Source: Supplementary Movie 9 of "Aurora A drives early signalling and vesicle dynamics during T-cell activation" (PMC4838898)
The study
The authors ask whether Aurora A, a kinase best known from mitosis, has a role when T cells are activated through their receptor (TCR). They remove it genetically in mouse cells or block it with the inhibitor MLN8237.

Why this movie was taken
It films vesicles carrying CD3ζ, a TCR subunit, in living primary mouse CD4+ T cells settled on glass coated with stimulating anti-CD3/CD28 antibodies, which produces a contact resembling an immunological synapse. Four panels: top left, WT; top right, KO (Aurora A-deficient; gene deletion induced with tamoxifen); bottom left, WT with MLN8237; bottom right, KO with MLN8237. Grey signal is CD3ζ-mCherry; the cells also carry EB3-GFP, not shown here. TIRF microscopy, 561 nm laser, about 200 nm depth, so only signal close to the glass is seen. One image every 110 ms, clock in seconds, 0 to 35.2 s. No scale bar; brightness and background differ between panels.

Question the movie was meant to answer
How do CD3ζ-bearing vesicles behave at the contact surface in each of the four conditions?

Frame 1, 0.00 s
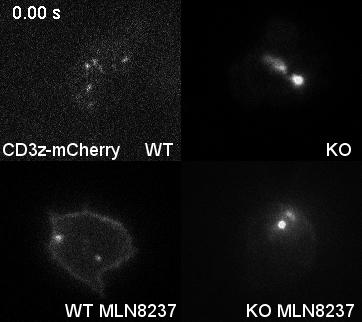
Each T cell here is pressing a stimulating contact onto antibody-coated glass, and CD3ζ-mCherry reports where it holds this signalling subunit of the TCR. Part of the CD3ζ pool sits in the plasma membrane and part in endosomal vesicles. In other T-cell work, the centrosome moves up to the synapse, and motors carry these vesicles along microtubules to it, where they can supply receptor and sustain signalling. Aurora A helps organise centrosomes and microtubules in mitosis, so the experiment asks whether this traffic needs it. Treating KO cells with MLN8237 tests whether the drug does anything beyond blocking Aurora A.

At the start, the WT cell has several small CD3ζ puncta spread across its contact, probably individual vesicles. The KO cell instead concentrates its signal in one large, bright body beside an elongated one, perhaps clustered vesicles or an enlarged endosomal compartment. The drug-treated WT cell carries CD3ζ along its angular contact edge, marking surface receptor, plus two puncta. The drug-treated KO cell has one compact bright body with a dimmer neighbour. Panel brightness differs, so receptor amounts cannot be compared, and one cell per condition may simply reflect cell-to-cell variation. Whether any vesicle is moving cannot yet be judged.

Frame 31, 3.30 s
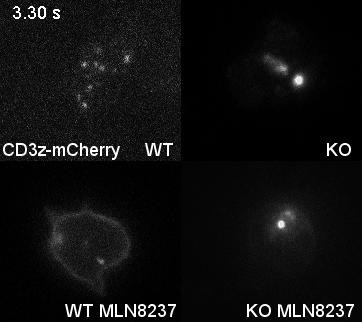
In the drug-treated WT cell, a CD3ζ vesicle at the contact edge comes close to the glass and then abruptly loses its compact shape. Its punctum brightens over the first 1.1 to 1.7 s, as expected for a vesicle settling nearer the membrane, while shifting slightly inward and along the margin. By about 2.2 s it has collapsed into a dim, broader patch that lingers. Fusion with the plasma membrane, spreading CD3ζ sideways, would give this, but so would retreat of the vesicle into blur. More than half of the punctum's excess signal is lost from the spot, which retreat explains easily and fusion only if CD3ζ diffuses far quickly, so receptor delivery cannot be claimed here. This cell's other vesicle shifts only slightly toward the nearby edge, while a corner of the contact pulls in and rounds.

WT vesicles make short local shifts, and a few brighten or appear, probably by approaching the glass; none makes a long run. The two KO bodies briefly look bridged, then separate, with little net travel. The drug-treated KO compartment stays essentially in place.

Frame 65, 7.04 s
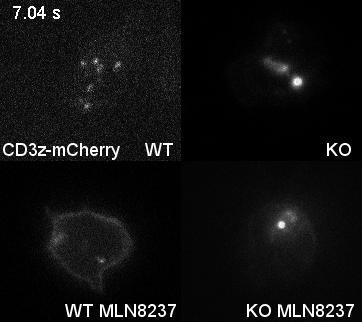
In the WT cell, CD3ζ vesicles switch from waiting to travelling. First, a vesicle lying just beyond the central pair stretches into a streak and runs into the pair between about 3.3 and 4.0 s. Then the outlying vesicle, which holds its place for about 2.5 s and brightens as if nearer the glass, shifts toward the main group, mostly after 6.4 s. Stop-then-go movement that converges on one place fits release from a tether and short motor-driven steps along microtubules, though no track is visible. Whole-cell drift does not explain it, since the neighbouring vesicles only jitter.

In drug-treated WT, a compact punctum reappears in the edge patch by 3.96 s, then fades to a patch again. Repeated approach and retreat of a vesicle, or a second arrival, would explain this better than one fusion event. The inner vesicle stays put.

The large KO body is brightest near 4.4 s and then begins to dim, and the elongated one changes shape slightly, neither travelling; faint puncta appear beyond the elongated one. In drug-treated KO, the compact body stays fixed while its dimmer neighbour spreads out, so that compartment is not inert.

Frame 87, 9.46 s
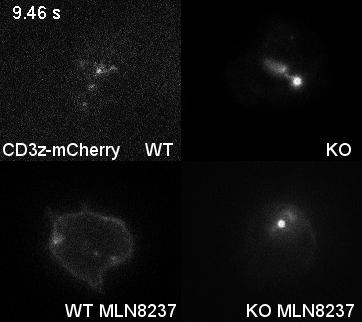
In the WT cell, dispersed CD3ζ vesicles gather into one cluster. The outlying vesicle that set off earlier keeps going the same way and reaches the central pair by about 8.3 s, just after those two have drawn together. By 9.46 s they form one elongated group. A sustained approach to one place favours motor transport over passive drift, probably along a microtubule, though tethering and true fusion look alike here. Two other WT vesicles fade, most likely by leaving the TIRF layer.

In drug-treated WT, the inner vesicle, nearly stationary until now, separates into two by about 7.5 s, and one part moves outward to near the contact edge. Either a carrier split or two adjacent vesicles parted; in either case MLN8237 has not stopped all movement. The edge punctum sharpens again by 7.8 s, so CD3ζ cargo keeps returning to that spot.

The KO bodies become linked by a thin bridge from about 7.8 s, perhaps a membrane tubule, without net travel. In drug-treated KO, the compact body stays put.

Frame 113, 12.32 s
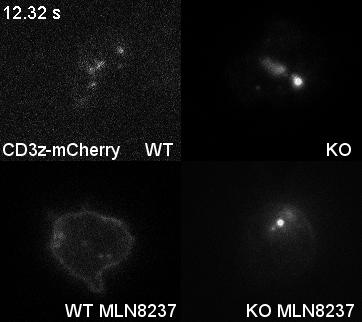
In the WT cell, the gathered CD3ζ vesicles disperse again, so the cluster was a transient meeting rather than a fusion into one compartment. A faint streak leaves the arm of the group at about 10.1 s and becomes a punctum beyond it by 10.45 s. A second vesicle at the arm then stretches outward from about 11.1 s and reaches the same spot by 11.9 s, leaving the core more compact. The first is still visible as the second sets out, so two vesicles use one path in succession, each taking less than a second. This favours motor transport along a shared microtubule, though none is imaged.

In drug-treated WT, the two inner vesicles that had parted draw close again, so their separation was reversible and need not have been carrier splitting. The edge punctum brightens from about 10 s, resolves into two by 11.3 s, then fades to a patch, favouring several vesicles coming and going at the edge.

The KO bodies lose their bridge but stay put, the large one dimming, while a small separate vesicle brightens nearby. In drug-treated KO, a small satellite becomes distinct beside the compact body, probably a neighbouring vesicle nearing the glass or one budding off.

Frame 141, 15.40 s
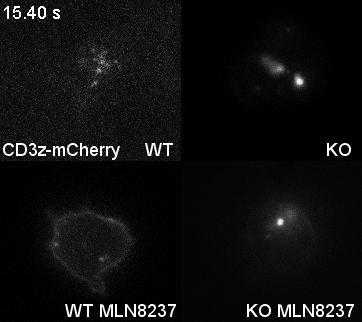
In the WT cell, the CD3ζ vesicle that had travelled outward now turns back. It pauses at the outlying spot until about 12.9 s, moves to the edge of the main group by 13.3 s, then dims and blends into it. Out, pause and fast return fit a cargo switching between opposing motors on a shared microtubule, though loss of one vesicle and arrival of another is possible. The core loosens into many dim puncta, probably vesicles spreading apart or lifting from the glass, while the vesicle just below it barely moves, perhaps tethered.

In drug-treated KO, a second satellite lies beyond the first by about 12.7 s. The two are visible together, each in a fixed place, before the inner one fades by about 14 s and the outer one remains. Separate vesicles approaching and leaving the glass explain this better than one vesicle travelling away from the body.

In drug-treated WT, the edge patch fades while a separate punctum farther along the margin becomes clear by 14.4 s, and the two inner vesicles draw together until barely resolved. In KO, the large body keeps shrinking without travelling, its bright area now about half that at 4.4 s, probably by lifting from the glass; a small vesicle stays near the pair.

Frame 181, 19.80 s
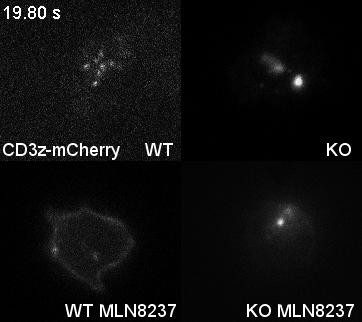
In the WT cell, a CD3ζ vesicle probably docks near the glass. At the side of the core, where a vesicle faded earlier and left a blurred haze, a punctum sharpens by about 16.2 s, brightens through 17.8 s and is still in place, somewhat dimmer, at 19.80 s. Sharpening out of haze with no sideways approach suggests that it descended from deeper cytoplasm, perhaps the same vesicle returning, though a quick move between frames is possible. Meanwhile the hazy core resolves into discrete vesicles, as expected if they come closer to the glass, and the vesicle below it stays fixed throughout, supporting tethering. Traffic here alternates between parking and movement.

In drug-treated WT, the inner pair separates and rejoins, then the cargo stretches and shifts inward, away from the nearby edge, between about 17.6 and 19.8 s. Such elongation suits pulling by motors or two vesicles in file, so MLN8237 leaves short-range movement intact.

In drug-treated KO, the diffuse neighbour sharpens into a second punctum by 19.03 s while the compact body stays fixed. The KO bodies remain anchored, the large one smallest around 16 to 17 s, while one small vesicle beside them persists and creeps slightly.

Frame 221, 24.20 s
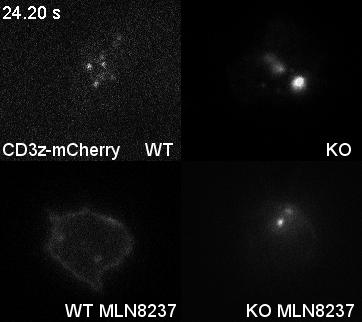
In the WT cell, a CD3ζ vesicle makes a quick outward run. From about 23.2 s a small vesicle at the far side of the core blurs into a streak, and by 23.65 s a sharp punctum sits beside a faint outlying vesicle that has been present since about 20 s. The two are still paired at 24.20 s. A directed move within half a second fits motor transport, probably along a microtubule, though one vesicle fading as another arrives is possible. The core thins as several vesicles fade, probably by leaving the TIRF layer, and the lower vesicle stays tethered.

In the KO cell, the large compartment stays parked but grows again: from about 22 s it becomes broader and rounder, while the elongated body beside it does not brighten. More of it settling near the glass, or vesicles joining it, could explain this. Its signal is clipped at the display maximum, so its interior cannot be read.

In drug-treated WT, the edge cargo creeps along the contact margin, then moves inward and spreads into a dim patch between about 22.8 and 24.2 s. A vesicle moving off and lifting from the glass explains this better than fusion at a fixed site; the inner cargo barely shifts. Drug-treated KO keeps its fixed body and dimmer neighbour.

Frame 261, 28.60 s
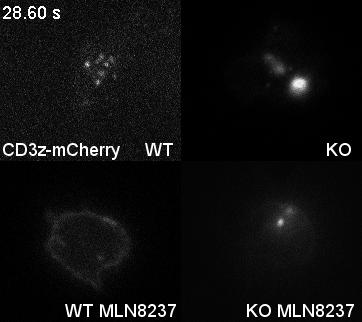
In the KO cell, the parked CD3ζ compartment keeps enlarging, toward the side away from the elongated body. Its bright area is about half as large again as at 24.20 s. More of a large compartment settling into the TIRF layer is likely, though vesicle crowding or fusion could add to it. The elongated body stays nearby and does not brighten, so the change belongs to this compartment rather than to illumination. One small vesicle creeps slowly beside the pair.

The WT core refills with discrete vesicles. The outlying one fades by about 27.5 s. Separately, a hazy vesicle at the side of the core sharpens from about 28 s and shifts outward by 28.60 s, so it probably belongs to the core rather than being the outlying one coming back. Another appears beyond the opposite side, peaks near 27.8 s and dims, suggesting a brief visit to the glass. The lower vesicle remains nearly fixed.

In drug-treated WT, the edge patch condenses into a small inner punctum by about 26.5 s, which then forms a curved streak reaching back toward the margin from about 27.6 s, as if one carrier were being drawn out or several lay in file. The inner cargo sharpens in place. Drug-treated KO is essentially unchanged, supporting stable anchoring in that cell.

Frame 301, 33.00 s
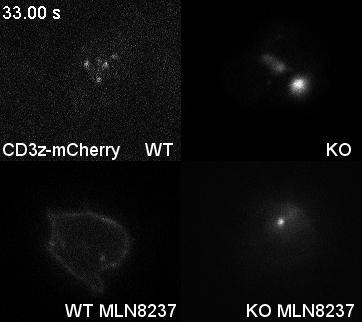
In the KO cell, the large CD3ζ compartment reverses its enlargement: it shrinks and dims by roughly a quarter by 33.00 s, mainly after about 31.6 s, without leaving its place. This reversal suits part of the compartment lifting out of the TIRF layer better than lasting growth by vesicle fusion. The elongated body dims much less over the same seconds, so bleaching alone cannot explain it.

In drug-treated KO, the dim neighbour loses definition from about 30.8 s and becomes haze by 33.00 s, while the compact body holds still. Vesicles retreating from the glass or dispersing would explain this.

In the WT cell, a small vesicle reappears beyond the core at about 29 s, at the outlying site, stays visible until about 31 s, shows again near 32.2 s and is lost by 33.00 s, probably by repeated approach to the glass. The core thins to a few discrete vesicles, with the lower one nearly fixed.

In drug-treated WT, the cargo inside the contact edge repeatedly draws out into a streak and shortens again, with a brighter spot nearer the margin around 32.2 s. The inner cargo fades by 30.80 s, then reappears almost in place by 33.00 s, suggesting vertical movement. The contact edge straightens and the pointed protrusion broadens, so the membrane remains dynamic under the drug.

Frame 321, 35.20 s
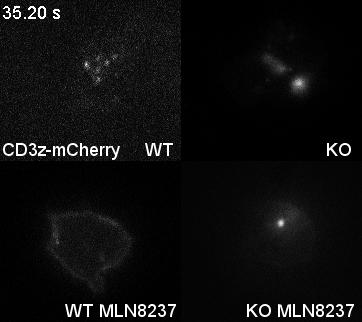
In the drug-treated WT cell, CD3ζ cargo at the contact edge returns and moves again. A punctum sharpens there by 33.33 s, then by 35.20 s becomes a short streak along the inside of the margin. One vesicle being pulled or two in file would explain this, so short-range movement persists under MLN8237. The inner cargo fades after 33.33 s without travelling, probably lifting from the glass, while the margin draws in beside the protrusion.

In the WT cell, a vesicle appears between the core and the nearly fixed lower vesicle from about 33.4 s and brightens on one spot, so descent toward the glass is likelier than lateral movement. The large KO compartment loses its bright peak in place, much faster than the elongated body dims, so retreat from the glass rather than bleaching probably dominates; a faint punctum lies between the two. Drug-treated KO keeps its fixed body and haze.

Overall, this WT cell shows the clearest lateral traffic and the KO bodies stay anchored. That would fit Aurora A supporting vesicle transport, but one cell per condition cannot establish it.

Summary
T cells hold CD3ζ at the surface and in endosomal vesicles that, in other T-cell work, move along microtubules and are recycled to the synapse (PMC6616304). Here the WT cell's small vesicles stop and go. One runs into the central pair at 3.3–4.0 s, the outlying one follows at about 6–8 s, and a group gathers by 9.46 s. Two vesicles then move out in succession to one spot (10.1–11.9 s), one comes back (about 13 s), and another runs outward at about 23.2–23.7 s. By 28.60 and 35.20 s the group is a compact set of discrete puncta. Many others appear and fade in place, probably by approaching or leaving the glass. In the KO cell, a large CD3ζ body and an elongated neighbour stay side by side. The large one shrinks from about 4.4 to 16 s, enlarges, mostly after 22 s, to about 30 s, then dims by 35.20 s. The drug-treated WT cell outlines its contact edge with CD3ζ, while a few vesicles part, rejoin and creep locally. The drug-treated KO cell keeps one fixed compact body beside a neighbour that sharpens and blurs. No vesicle fusion with the plasma membrane can be established in any cell.

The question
The movie answers it partly. WT vesicles make the clearest lateral moves, changing arrangement between 0.00, 9.46, 15.40 and 28.60 s. The main KO bodies remain anchored in those same frames, with only small vesicles flickering or creeping nearby. Drug-treated WT vesicles move, but only over short distances (9.46, 15.40, 35.20 s). Drug-treated KO stays as anchored as KO, so the drug adds no obvious further defect, though little movement remained to lose. This fits Aurora A supporting vesicle mobility. The study's companion Jurkat films point the same way: control vesicle tracks run radially far into the cell's lobes, while drug-treated ones stay mostly short around a central ring. One cell per condition, differing cargo size and brightness, and no visible microtubules leave cause, typical behaviour and actual receptor delivery unresolved.

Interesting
First, the KO cell's large compartment shrinks, enlarges and dims again without travelling (bright area roughly halving from 4.4 to 15.4 s, then nearly tripling by 28.60 s), while its elongated neighbour only dims slowly. It may lift from and settle onto the glass, or lose and gain vesicles. I am confident of the change, but not of the cause. Alternating TIRF with volumetric imaging, plus recycling-endosome and lysosome markers, would separate these.

Second, the lower WT vesicle, which I called tethered, stays in view almost continuously and creeps toward the core between 0.00 and 35.20 s, mainly at about 9–13 s and 24–30 s. Slow inward actin flow or a sluggish motor could carry it. My confidence is moderate. The EB3-GFP channel, an actin marker, and dynein or actin inhibitors would test this.

Third, the drug-treated WT cell repeatedly shows CD3ζ cargo near one stretch of its contact edge (0.00, 9.46, 15.40, 35.20 s). This may be a site of vesicle capture, exocytosis or internalisation. The recurrence is fairly clear, its function uncertain. A pH-sensitive extracellular tag on a TCR/CD3 subunit, with a clathrin marker, could distinguish them.

